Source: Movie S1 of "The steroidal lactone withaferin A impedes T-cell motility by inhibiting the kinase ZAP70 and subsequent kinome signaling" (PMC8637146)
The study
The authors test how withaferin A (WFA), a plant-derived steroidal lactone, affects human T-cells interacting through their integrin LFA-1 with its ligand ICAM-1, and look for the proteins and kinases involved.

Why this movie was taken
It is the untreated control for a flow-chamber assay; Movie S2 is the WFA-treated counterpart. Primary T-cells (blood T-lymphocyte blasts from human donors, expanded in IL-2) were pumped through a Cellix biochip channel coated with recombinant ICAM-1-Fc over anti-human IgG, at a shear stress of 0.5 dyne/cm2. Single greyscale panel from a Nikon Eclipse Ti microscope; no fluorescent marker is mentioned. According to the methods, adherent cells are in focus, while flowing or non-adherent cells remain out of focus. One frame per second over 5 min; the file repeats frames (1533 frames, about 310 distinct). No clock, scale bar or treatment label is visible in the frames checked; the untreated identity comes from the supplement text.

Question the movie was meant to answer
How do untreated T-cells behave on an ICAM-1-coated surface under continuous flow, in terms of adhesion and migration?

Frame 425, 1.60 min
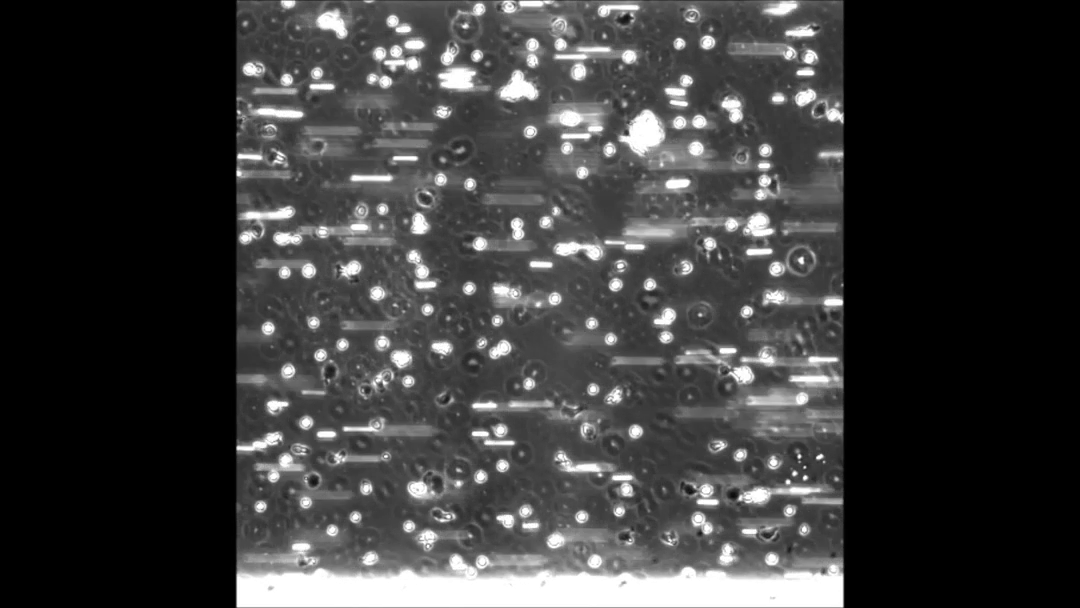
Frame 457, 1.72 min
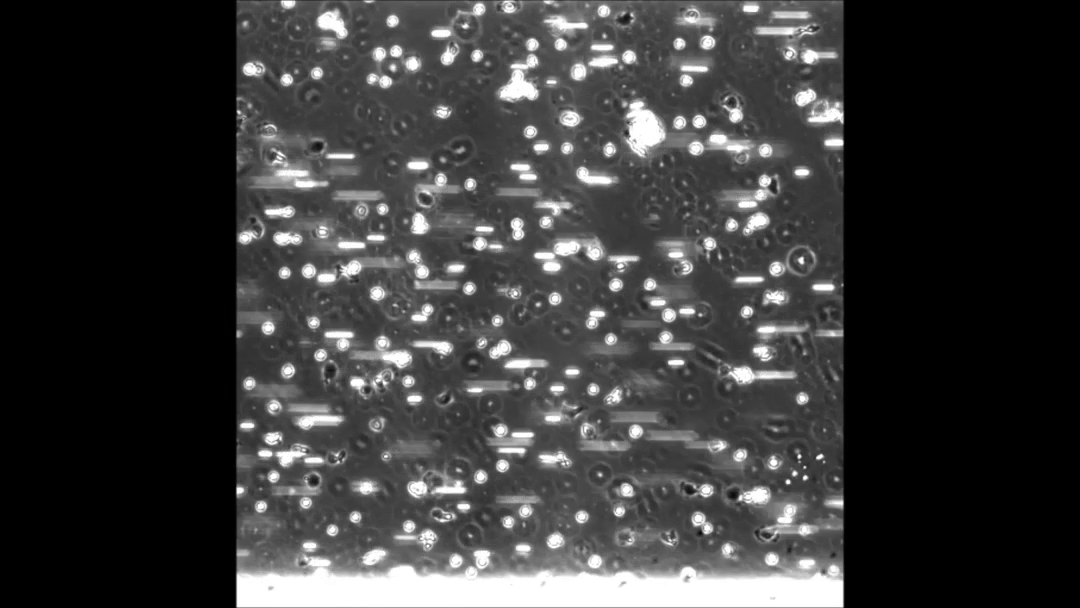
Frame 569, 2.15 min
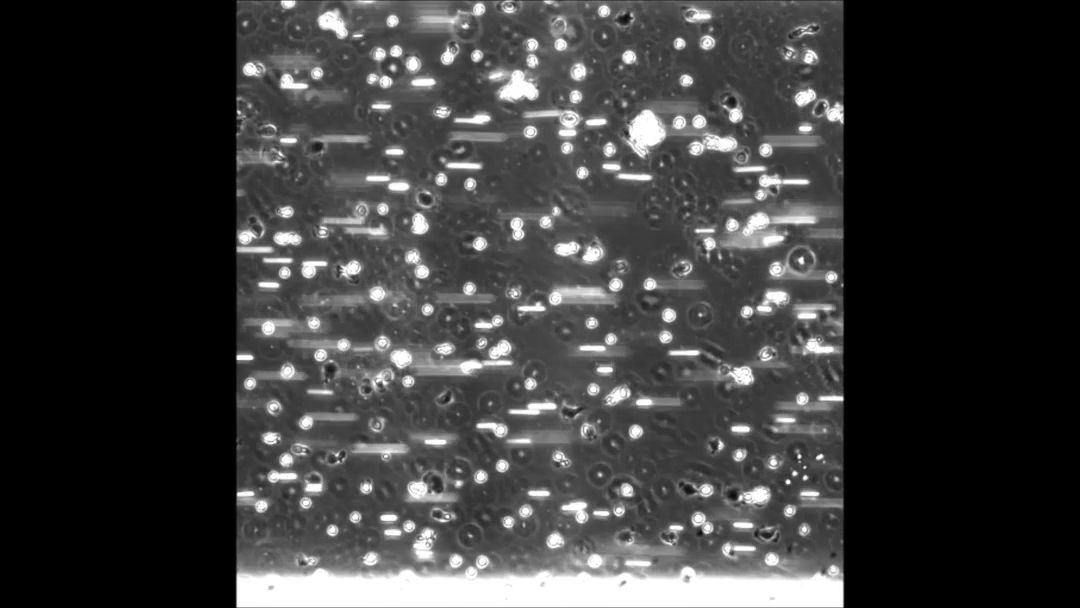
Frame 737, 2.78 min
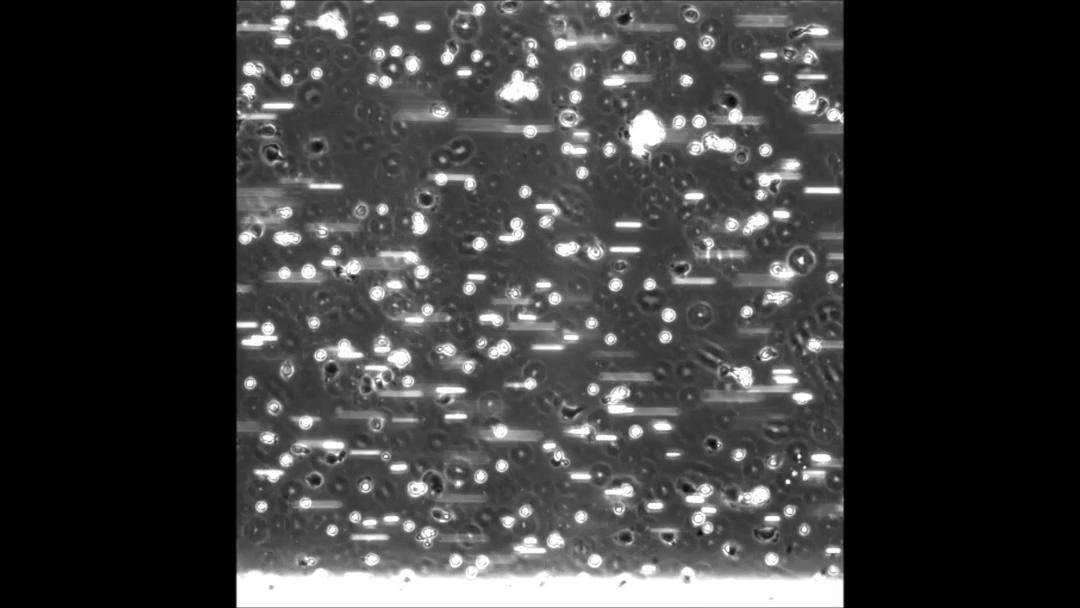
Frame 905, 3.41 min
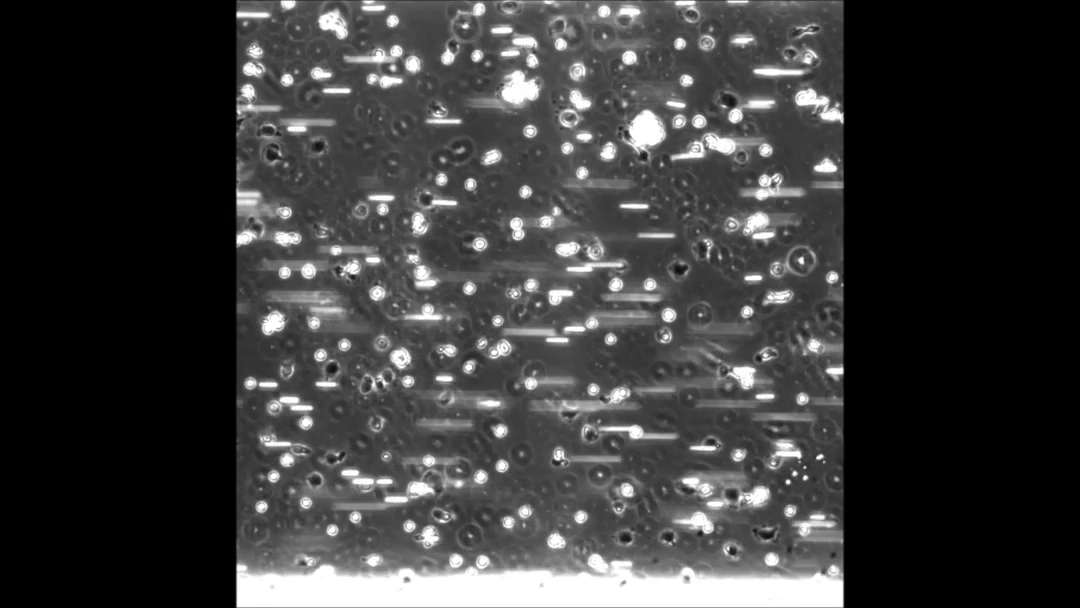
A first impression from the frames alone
Long silent wait after arrest, then a quick switch to a dark spread-like form. Seen: this cell is absent at 1.43 min and present at 1.57 min. It stays round and bright until about 3.2 min, loses its rim from about 3.3 min, and is dark and irregular by about 3.9 min. The wait is about three times longer than the change itself. A lower-right cell that arrives by about 0.57 min darkens by about 1.85 min, so the wait varies. Inference: the pattern resembles a threshold event, perhaps LFA-1 outside-in signalling building up until actin protrusion starts, rather than steady passive flattening. A membrane rupture could also be abrupt.

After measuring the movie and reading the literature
Caught T cells wait, then start flattening
One T cell caught from flow on an ICAM-1-coated surface stays round for about one and a half minutes and then turns flat and dark over about one more minute; about a third of 30 newly caught cells dim like this, at very different times and speeds.

When a T cell is caught from flow on ICAM-1, does it flatten at once or after a delay? What could not be tested comes first: there is no viability dye, actin marker or LFA-1 reporter, so cause and mechanism remain inference. The claim of a long wait followed by a quick switch is also not general. Only 3 of 10 dimming newcomers waited longer than they took to change, and none waited three times as long.

The cell pointed out is real. It is absent at 90.4 s and fixed at 91.1 s. Its brightness and shape stay level until a notch appears on its top edge at about 176 s. Brightness is half lost at 216 s and 90% lost at 248 s, leaving a dark body whose outline keeps changing. A decline starting at arrest fits badly (rms 18-24 against 2.9). A smooth logistic fits as well as a plateau with a corner, so the start is delayed but not shown to be sudden. A neighbour one diameter away stays bright, which argues against focus or illumination.

Among 30 newcomers chosen by eye from 67 detections, 10 dim by at least 20%. Nine of these barely change in the first 40 s, and eight fit a delayed ramp far better than an exponential. Their delays to 10% loss run from 26 to 129 s. The comparison cell at lower right has essentially no wait. Eighteen of the 30 change by 7% or less before the movie ends, some after short follow-up. The start rate peaks at 80-120 s, but a constant rate explains this well enough (p = 0.05-0.18), so a threshold or timer is not supported.

The best reading is delayed, active spreading of a live cell. Rupture fits poorly but is not excluded. A passing cell was deflected onto the target about 5 s before its notch; a weak test over 23 cells found no significant excess of such contacts. With exposure matched, 29 of 93 cells in the untreated movie and 4 of 80 in the WFA movie lose over 30% of brightness. This agrees with the paper's static images but is one movie per arm.

The paper counts adherent cells in 50 s and shows shapes at 30 min; no single-cell delay was found. The behaviour is known in kind: Jurkat cells on peptide-MHC spread after a lag of about two minutes. What is left as new is a variable lag measured in primary blasts on ICAM-1 under flow, in one movie.

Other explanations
1. Smooth passive flattening from arrest: against it, the target plateau and 8 of 10 fits. It fits #5 and #45, and several cells dim slowly before the main fall. About 7% for the target.
2. Death or membrane rupture: against it, a one-minute change from one edge, then a high-contrast body that keeps changing outline and drifts 2 px. No dye, so not excluded. About 8%.
3. Focus or clipping: against it, the older cell 14 px away stays bright throughout. Clipping could still hide early change at the cell centre. About 5%.
4. Collision as trigger (could act together with spreading): a flowing cell is deflected onto the target at 170.6 s, about 5 s before the first notch. Against it, streaks near the target were frequent and contacts before onset were not significantly raised in 23 cells (1.74 against 1.44 per window, p=0.14). That test is weak: its onset marker (4% dimming) falls about 12 s after the visible notch, and the proxy cannot tell a touch from a cell passing overhead. About 10% as a contributor.

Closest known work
PMC4657482 (opened), the nearest: Jurkat T cells on pMHC surfaces at 1 frame/s; rapid spreading after a lag of about 2 min (table 73-130 s; pooled means 109-146 s), called all-or-none, in a fraction of cells. Same: lag, then faster spreading, similar times, non-responders. Different: TCR ligand, no continuous flow, Jurkat, contact area rather than phase appearance.
PMC7922487 (opened): same assay; the lag does not depend on peptide or its concentration.
PMC6527389 (opened): primary CD4 T cells on ICAM-1 under flow arrest, spread and crawl upstream; tracked from spreading, no lag in the passages read.
PMC6310885 (abstract only): non-linear fibroblast spreading.
Left as new: only a measured, variable lag for primary blasts on ICAM-1 under flow, in one movie.

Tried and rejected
Preferred delay: hazard peak not significant. Collision as a general trigger: not significant, weak test. Abrupt switch: logistic fits as well as a cornered ramp. Flow direction from arrest streaks: unclear at 1 frame/s, so no upstream claim. First S1/S2 comparison (36/100 against 4/32) mixed automatic and visual calls and was replaced by the exposure-matched one. Its p values treat cells as independent although there is one movie per arm, so they do not establish a drug effect.

